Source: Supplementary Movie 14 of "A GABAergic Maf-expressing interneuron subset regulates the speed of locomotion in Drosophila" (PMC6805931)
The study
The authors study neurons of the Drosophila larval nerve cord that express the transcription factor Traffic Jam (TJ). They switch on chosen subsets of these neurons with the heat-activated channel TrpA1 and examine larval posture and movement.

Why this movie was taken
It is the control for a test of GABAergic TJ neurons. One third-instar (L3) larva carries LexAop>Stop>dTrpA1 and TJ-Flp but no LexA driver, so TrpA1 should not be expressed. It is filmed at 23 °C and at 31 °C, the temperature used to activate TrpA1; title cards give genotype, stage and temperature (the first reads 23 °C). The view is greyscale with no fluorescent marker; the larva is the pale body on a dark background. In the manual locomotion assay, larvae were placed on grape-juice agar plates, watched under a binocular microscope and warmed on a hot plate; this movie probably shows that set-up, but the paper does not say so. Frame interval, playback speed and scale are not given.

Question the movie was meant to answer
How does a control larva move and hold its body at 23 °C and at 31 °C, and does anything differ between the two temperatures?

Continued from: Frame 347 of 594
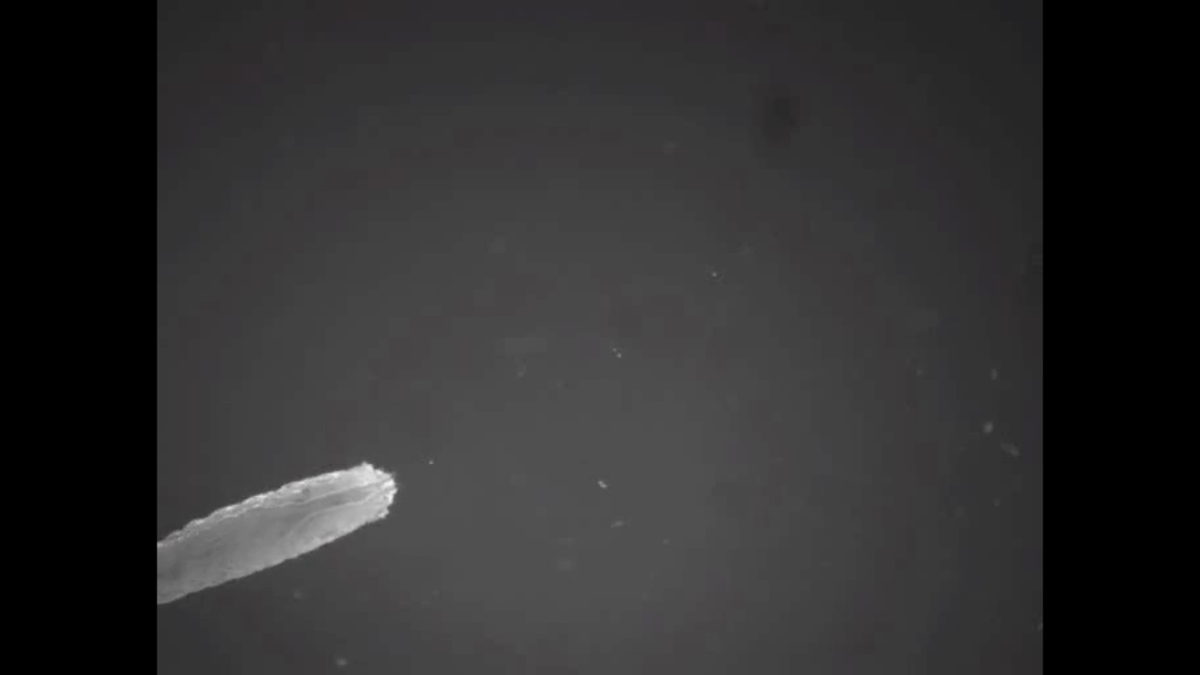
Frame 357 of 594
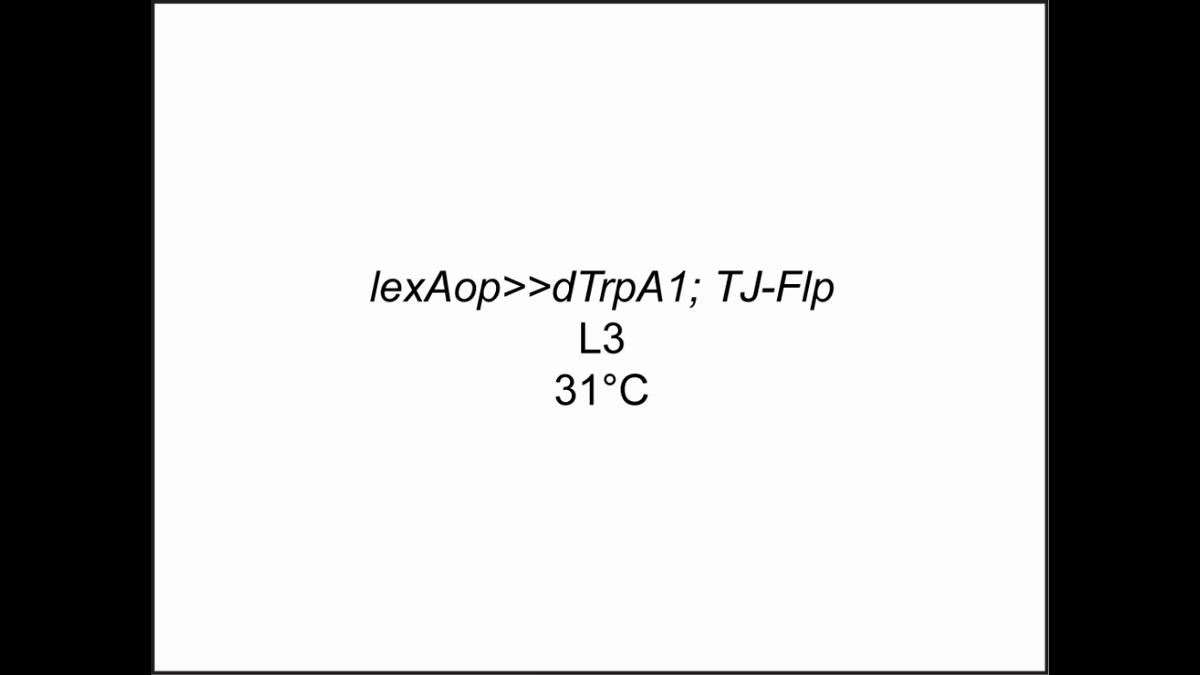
The control larva is now to be tested at 31 °C, warm enough to open TrpA1 in any neuron that carries it. The card shows the same genotype and stage with only the temperature changed, and no animal is in view, so nothing can yet be said about its response. The warming itself is not shown either. The last picture of the larva at 23 °C was held still for nine frames before the card, so its stillness there is editing and not a behavioural pause.

The 23 °C baseline is an extended body with steady forward strides roughly every 21 movie frames, tail-to-head folding, and steering bends that straighten again. TJ-Flp may have removed the stop cassette in TJ neurons, but without a LexA driver they should still lack the channel, so this coordination should survive heating. In other work, D. melanogaster larvae crawl faster at 32 °C than near 25 °C (PMC8411537), so a faster cycle would probably reflect warmer nerve and muscle or the larva's own thermosensory neurons. Lost waves, sustained curling or paralysis would instead raise the possibility of leaky TrpA1 or heat stress.

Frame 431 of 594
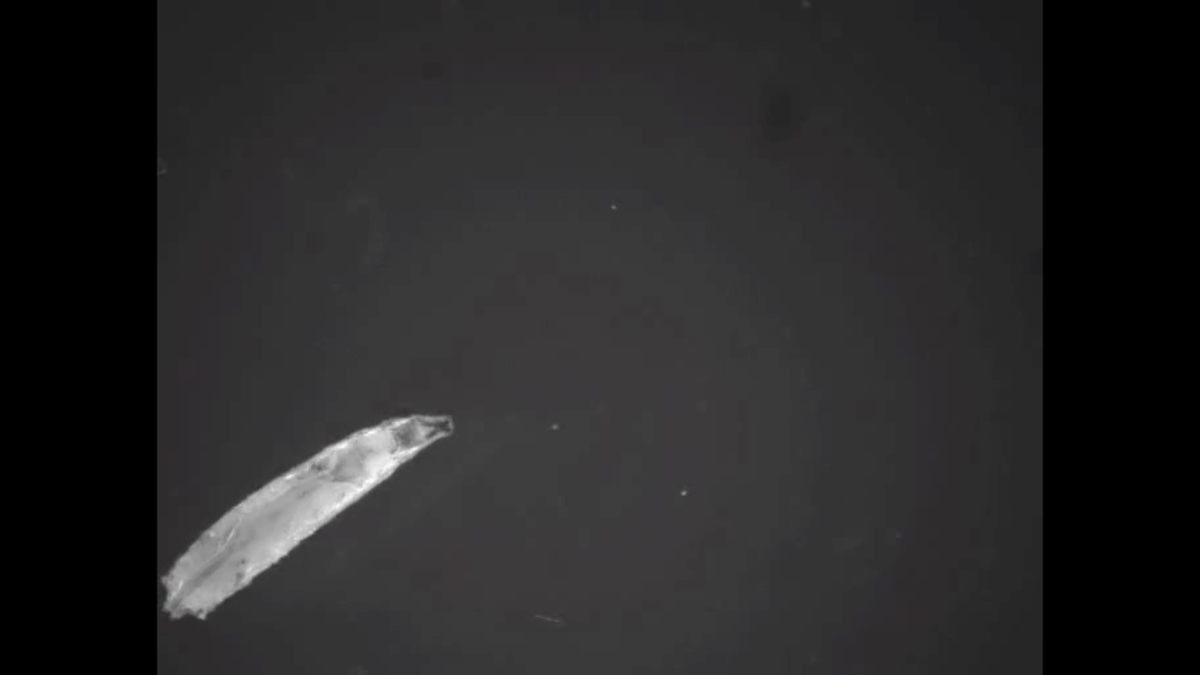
At 31 °C the control larva still holds an extended body, so heat has not left it curled, bunched up or flaccid. The head is narrowed with the dark mouthparts at its tip, the front is turned to one side, and the blunt tail spreads its small projections. This is the same combination seen in the hold phase of the 23 °C stride, when the tail probably anchors and the front reaches out. A pale line in the rear, probably a tracheal trunk, looks kinked, but the rear flanks are smooth, so one view cannot say which segments are contracting.

The front bend, roughly 15°, is within the range of ordinary steering at 23 °C. Balanced posture is what we expect if TJ neurons lack TrpA1 because there is no LexA driver, though posture alone does not prove the channel is absent. As this is the first view of the animal in the heat, the following frames must show whether it strides, and whether its cycle differs from about 21 movie frames.

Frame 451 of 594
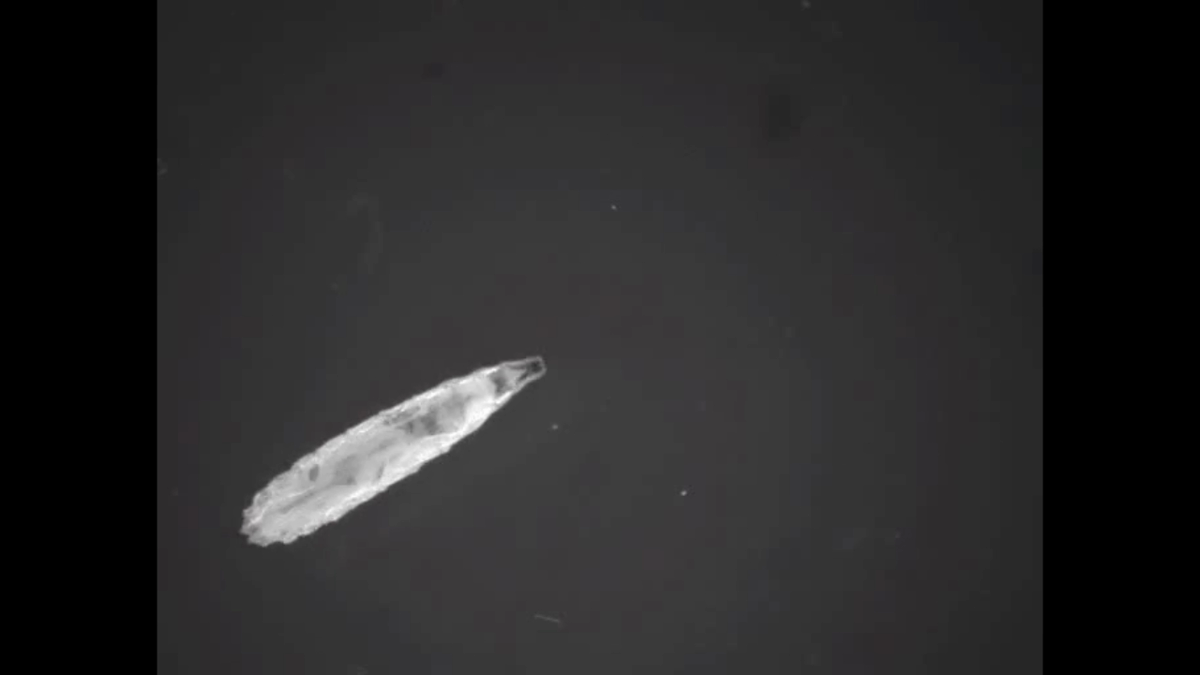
At 31 °C the control larva crawls forward with the same stride pattern but a faster rhythm. Two strides carry it about a third of its length in 20 movie frames. In each, the tail rounds up and starts forward while the blunt head tip barely moves, shortening the body by about 6%; folds bunch beside the tail, and the head then shoots out narrow. In the first, the tail then spreads and holds while body-wall motion travels forward, reaching the front as the second tail advance begins.

Matching stages recur about every 12 movie frames, against about 21 at 23 °C, while each stride still gains about a sixth of a body length. Heat therefore seems to raise stride rate rather than stride length. Both parts repeat frames in the same pattern, so the movie was converted alike for both, but equal recording speed is not stated. In other work D. melanogaster larvae also crawl faster at 32 °C (PMC8411537). Warmth probably speeds neurons and muscle, and the larva's own thermosensory neurons may add drive. The intact rhythm fits TJ neurons without TrpA1.

The front bend has straightened as the body takes up a slightly new heading, the same mild steering seen at 23 °C.

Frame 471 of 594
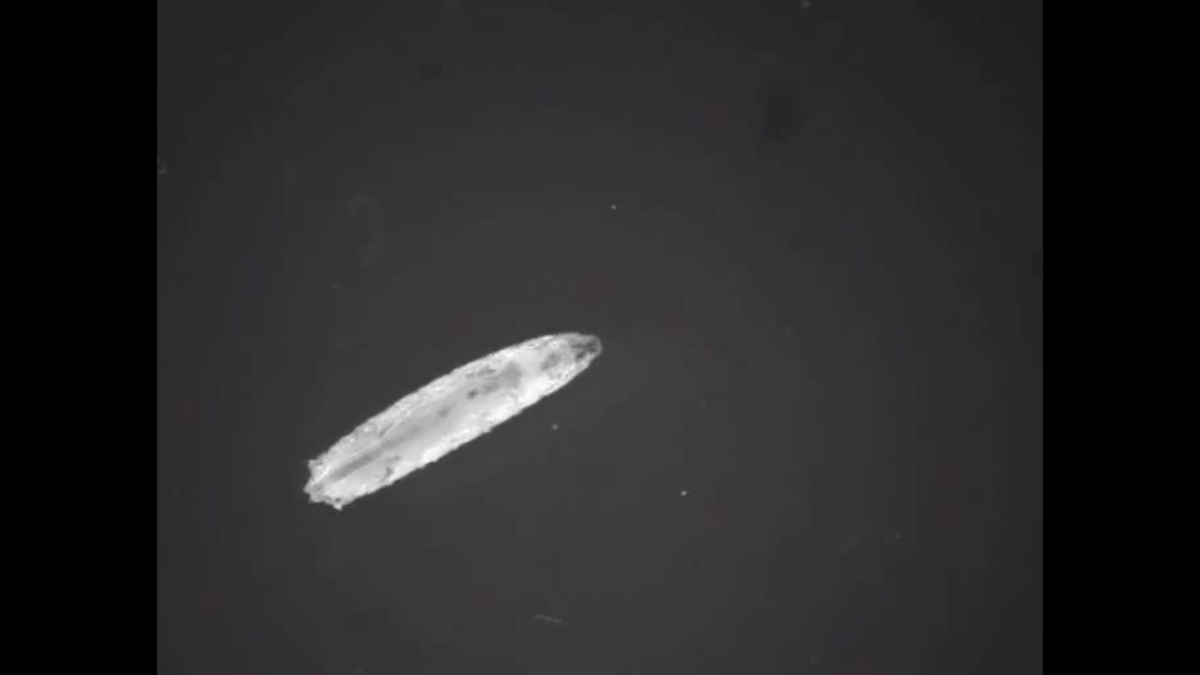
At 31 °C the control larva keeps its fast, ordered crawling rhythm. It completes one stride and is poised for the next, gaining about a sixth of a body length per stride on an almost unchanged heading. Similar stages fall about 13 movie frames apart, so the quicker cycle persists, if both parts were recorded at the same speed.

The contraction wave shows clearly. While the tail holds, kinks in pale lines, probably the tracheal trunks, lie toward the rear, then in the front third, as the rear flanks smooth and the dark midline streak there lengthens. Body-wall motion crosses from near the tail to the front in only about eight or nine frames. This fits rear segments relaxing behind a tail-to-head wave. The head then blunts as the tail starts forward, shortening the body, before the head shoots out in about three frames. The next hold repeats the sequence and ends with the head beginning to blunt.

Heat therefore seems to shorten the travelling wave along with the rest of the cycle while keeping its order, as expected if TJ neurons lack TrpA1 and still time the segments normally.

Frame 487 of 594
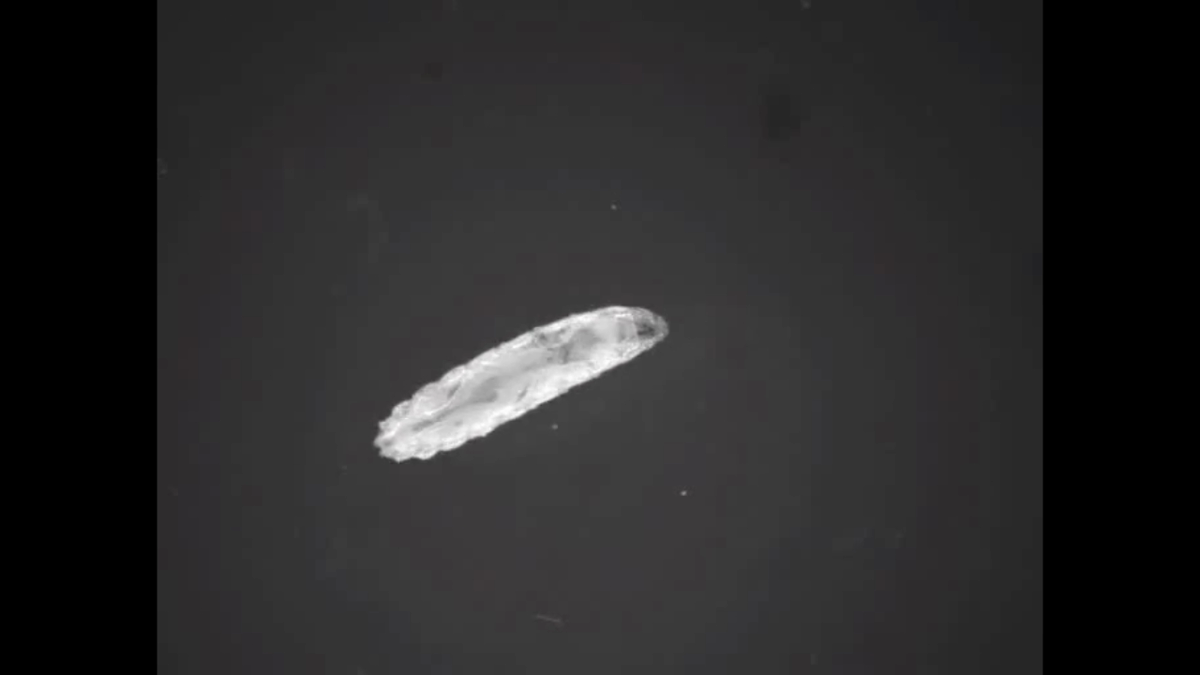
At 31 °C the control larva steers without losing its fast rhythm. It makes one stride and the tail advance of another, the tail gaining about a quarter of a body length. The two tail advances start roughly 12–13 movie frames apart, so the quickened cycle persists.

In the first stride, head and tail move together with little shortening, and folds appear by the tail; the head draws back blunt and then narrows straight ahead. While the tail holds, the dark midline streak in the rear lengthens again, consistent with rear segments relaxing behind the wave. Near the end of the hold, before the tail moves, the head tip blunts and draws back once more, then is thrust out narrow, turned about 15° to one side. The tail then advances, and the front keeps a slightly shallower bend while folds bunch over the rear flanks.

Anterior muscles on the inner side of the bend are probably driven harder, while the rear stays evenly driven. This brief retract-and-redirect could be sensory sampling or just steering, and the bend is no larger than those at 23 °C. It does suggest that the circuits for bending and striding still cooperate in the heat.

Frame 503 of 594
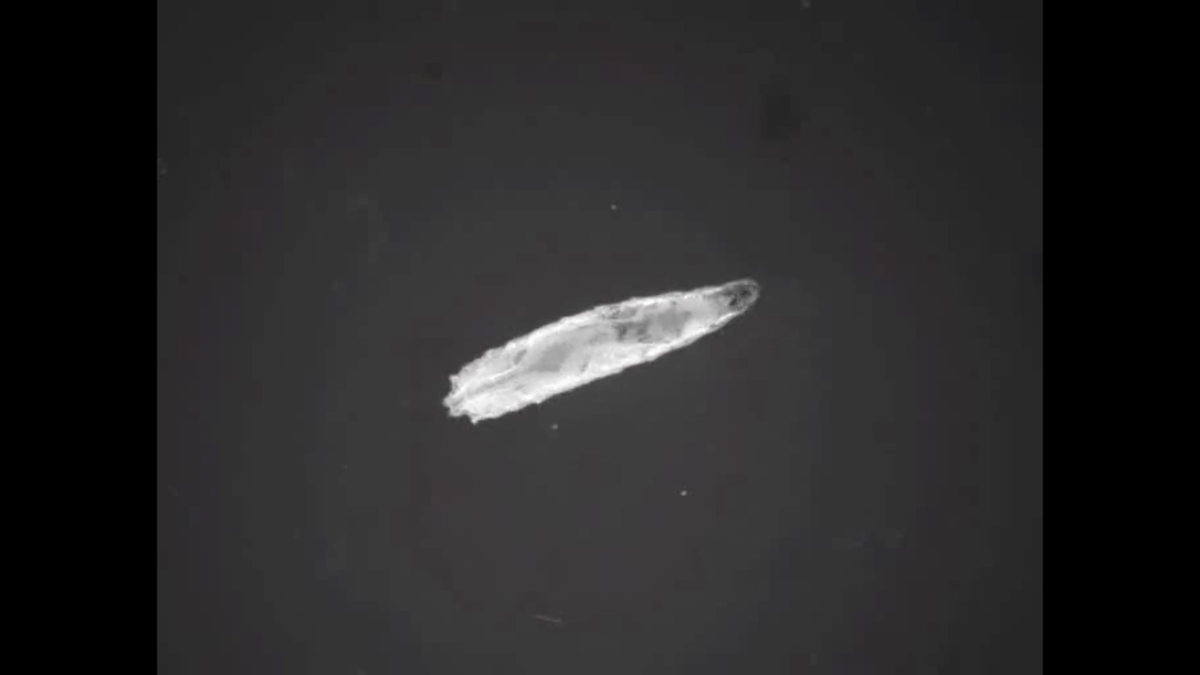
The control larva completes its turn at 31 °C while keeping the quick rhythm, finishing one stride and making another. The tail gains about a quarter of a body length and the head slightly more. Matching stages (blunt head, rounded tail with folds beside it) recur about 13 movie frames apart, the usual interval in the heat and well below the 21 at 23 °C.

The head first shoots out, draws back blunt and re-extends to one side, then both ends nearly hold. Meanwhile the rear flanks smooth, the tail spreads, and the midline streak lengthens forward, consistent with relaxation behind a tail-to-head wave. The tail then starts ahead of the head again: over about four frames it gains far more ground than the blunt head and the body shortens by about 6%, before the head is launched about twice as far as the tail in the next few frames.

The front bend persists through the hold and disappears as the head is launched, while the rear follows into line. Left–right drive has probably evened out, so this was another mild course correction, not sustained curling.

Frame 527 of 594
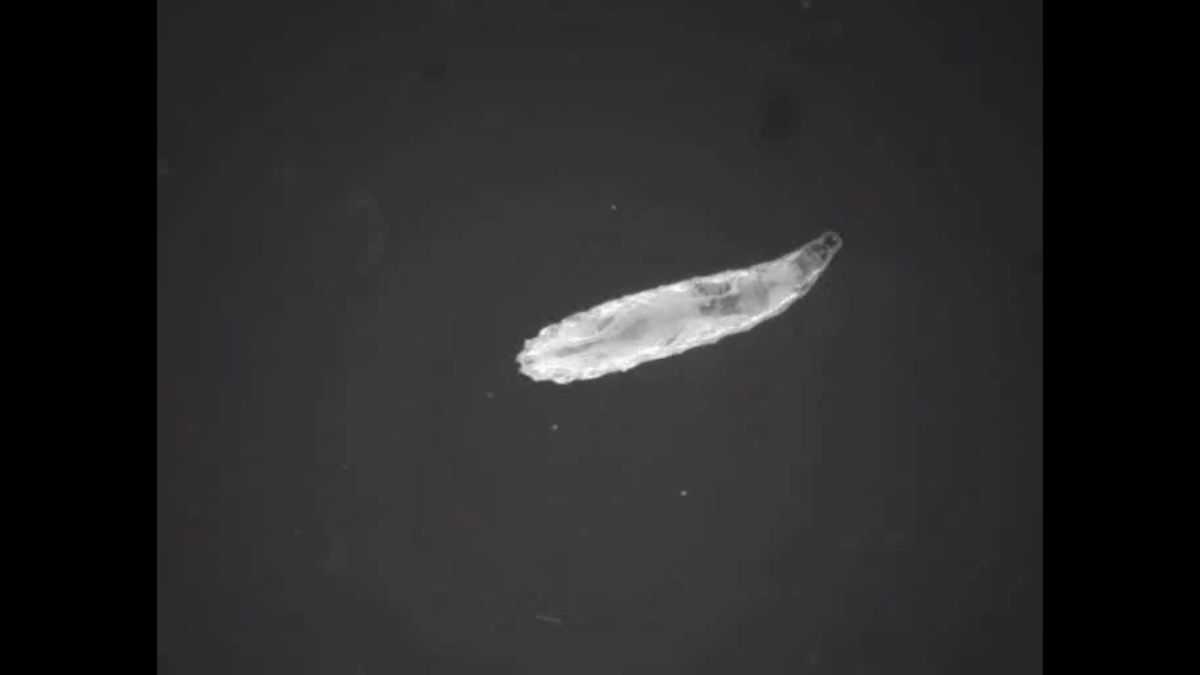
At 31 °C the control larva finishes one stride, then redirects its head as the next begins, so its circuit again couples steering to the crawling cycle. The tail gains about a quarter of a body length. Comparable stages fall 12 to 14 movie frames apart, so the rhythm has not slowed in the heat.

In the first stride the tail starts ahead of the head, shortening the body slightly before the head shoots out, less than in the previous stride, so the size of the tail lead varies. During the hold the rear midline streak lengthens and a kinked line, probably a trachea, straightens, as expected if rear segments relax behind the wave.

The launched head has curved the front slightly to one side, by about 12°; in the next stride the head blunts, then swings sharply to about 20° on the other side within four frames as the tail advances. Asymmetric drive is probably applied as the wave finishes and the front re-extends. The earlier retract-and-redirect came before the tail moved, whereas this one falls within the tail advance, so the two are not at the same moment of the cycle. The bends are no larger than those at 23 °C, so they do not show that heat increases turning.

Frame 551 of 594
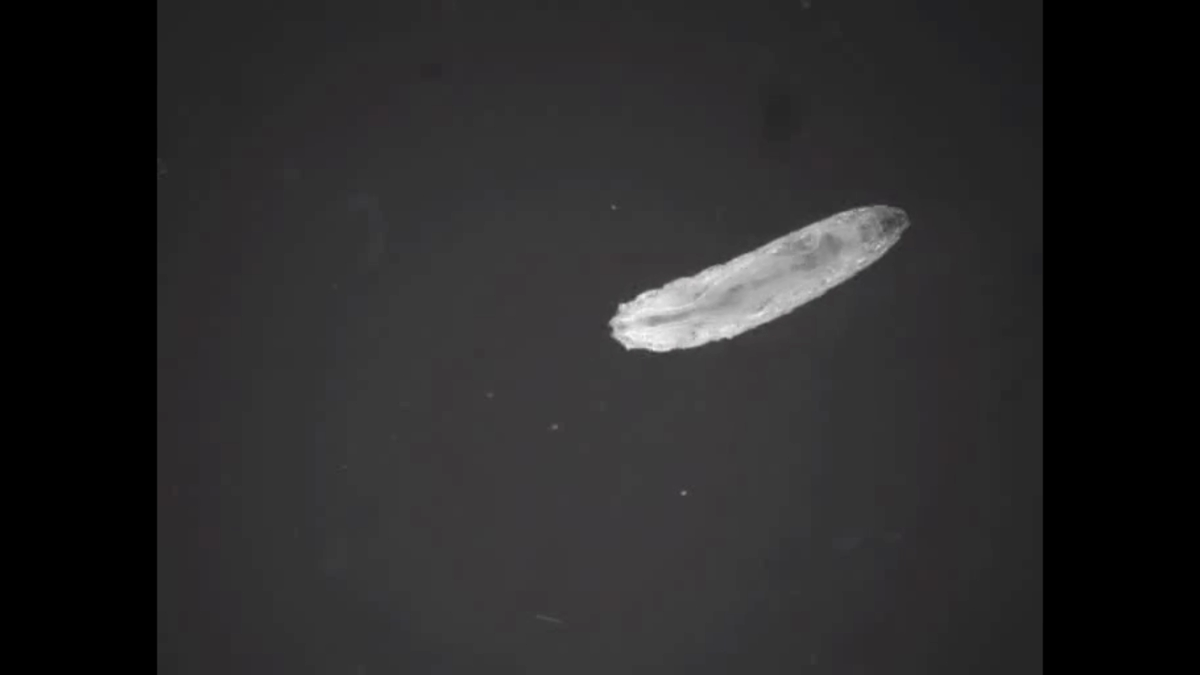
The control larva turns its redirected head into a new body heading at 31 °C without breaking the fast rhythm. It finishes one stride, makes another and starts a third, the tail gaining about 0.3 of a body length. The two blunt-headed, tail-first stages fall about 12 movie frames apart, the usual interval in the heat.

The tail finishes its advance while the bent head draws back blunt and re-extends on the same line with the mouthparts at the tip, probably to grip. The tail then leads, shortening the body by roughly 7%, before the head shoots out within about four frames as the rear follows. During the next hold the head draws back, narrows again and tilts slightly back the other way; the tail starts forward again with the head almost still.

The sharp front bend shrinks from about 20° to under 10° within one stride. Anterior left–right drive has probably been rebalanced, with a small counter-correction. Such quick recovery argues against sustained bending, and fits TJ neurons that are not being forced to fire.

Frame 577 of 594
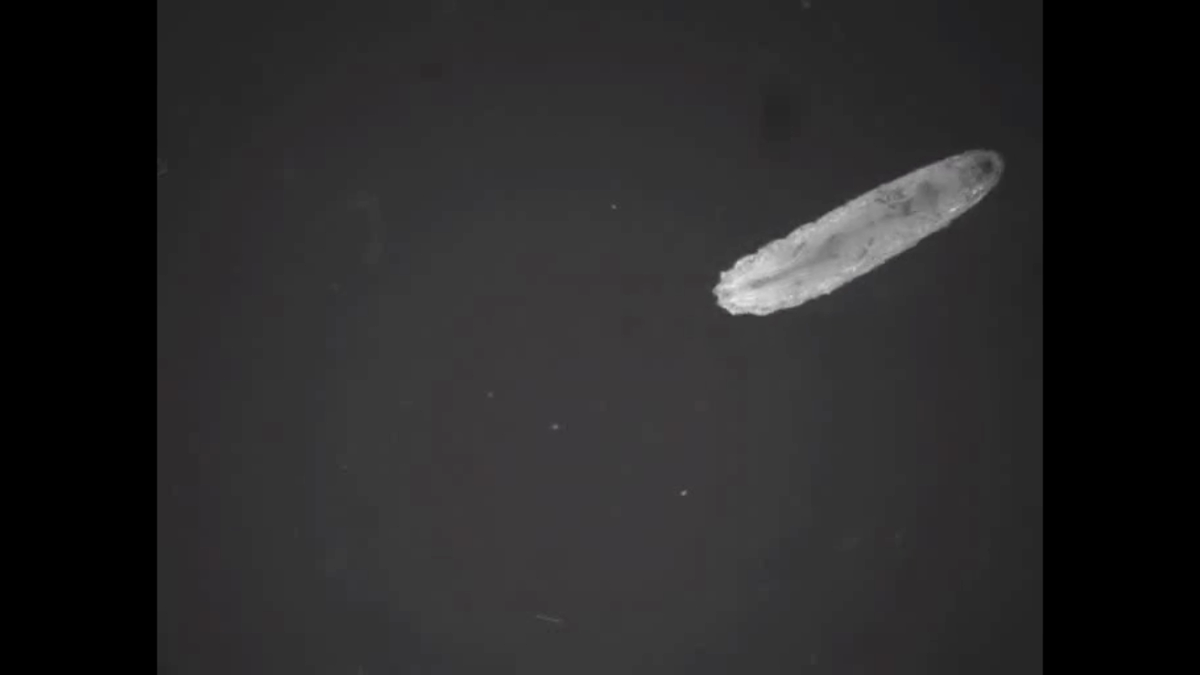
At 31 °C the control larva repeats its fast crawling cycle twice in almost identical form, with no sign that continued heat is weakening it. Head and tail each gain about a third of a body length, or a sixth per stride. Blunt-headed stages recur about 13 movie frames apart, against about 21 at 23 °C, so stride rate is roughly 1.6 times higher if both parts were recorded at the same speed.

In each cycle the head shoots out within about four frames as the tail advances, draws back and re-extends, then both ends nearly hold. The first launch carries the head briefly to one side, and it is back in line within a few frames. Folds and a dark internal gap in the rear third disappear as the rear smooths and the tail spreads, while pale contents crowd into the narrowed front. Probably the wave is passing forward, relaxing the rear and displacing body fluid and organs. The tail then moves with the head still, shortening the body by nearly a tenth before the next launch.

The heading shifts only a few degrees and no curl appears, again as expected if TJ neurons lack TrpA1.

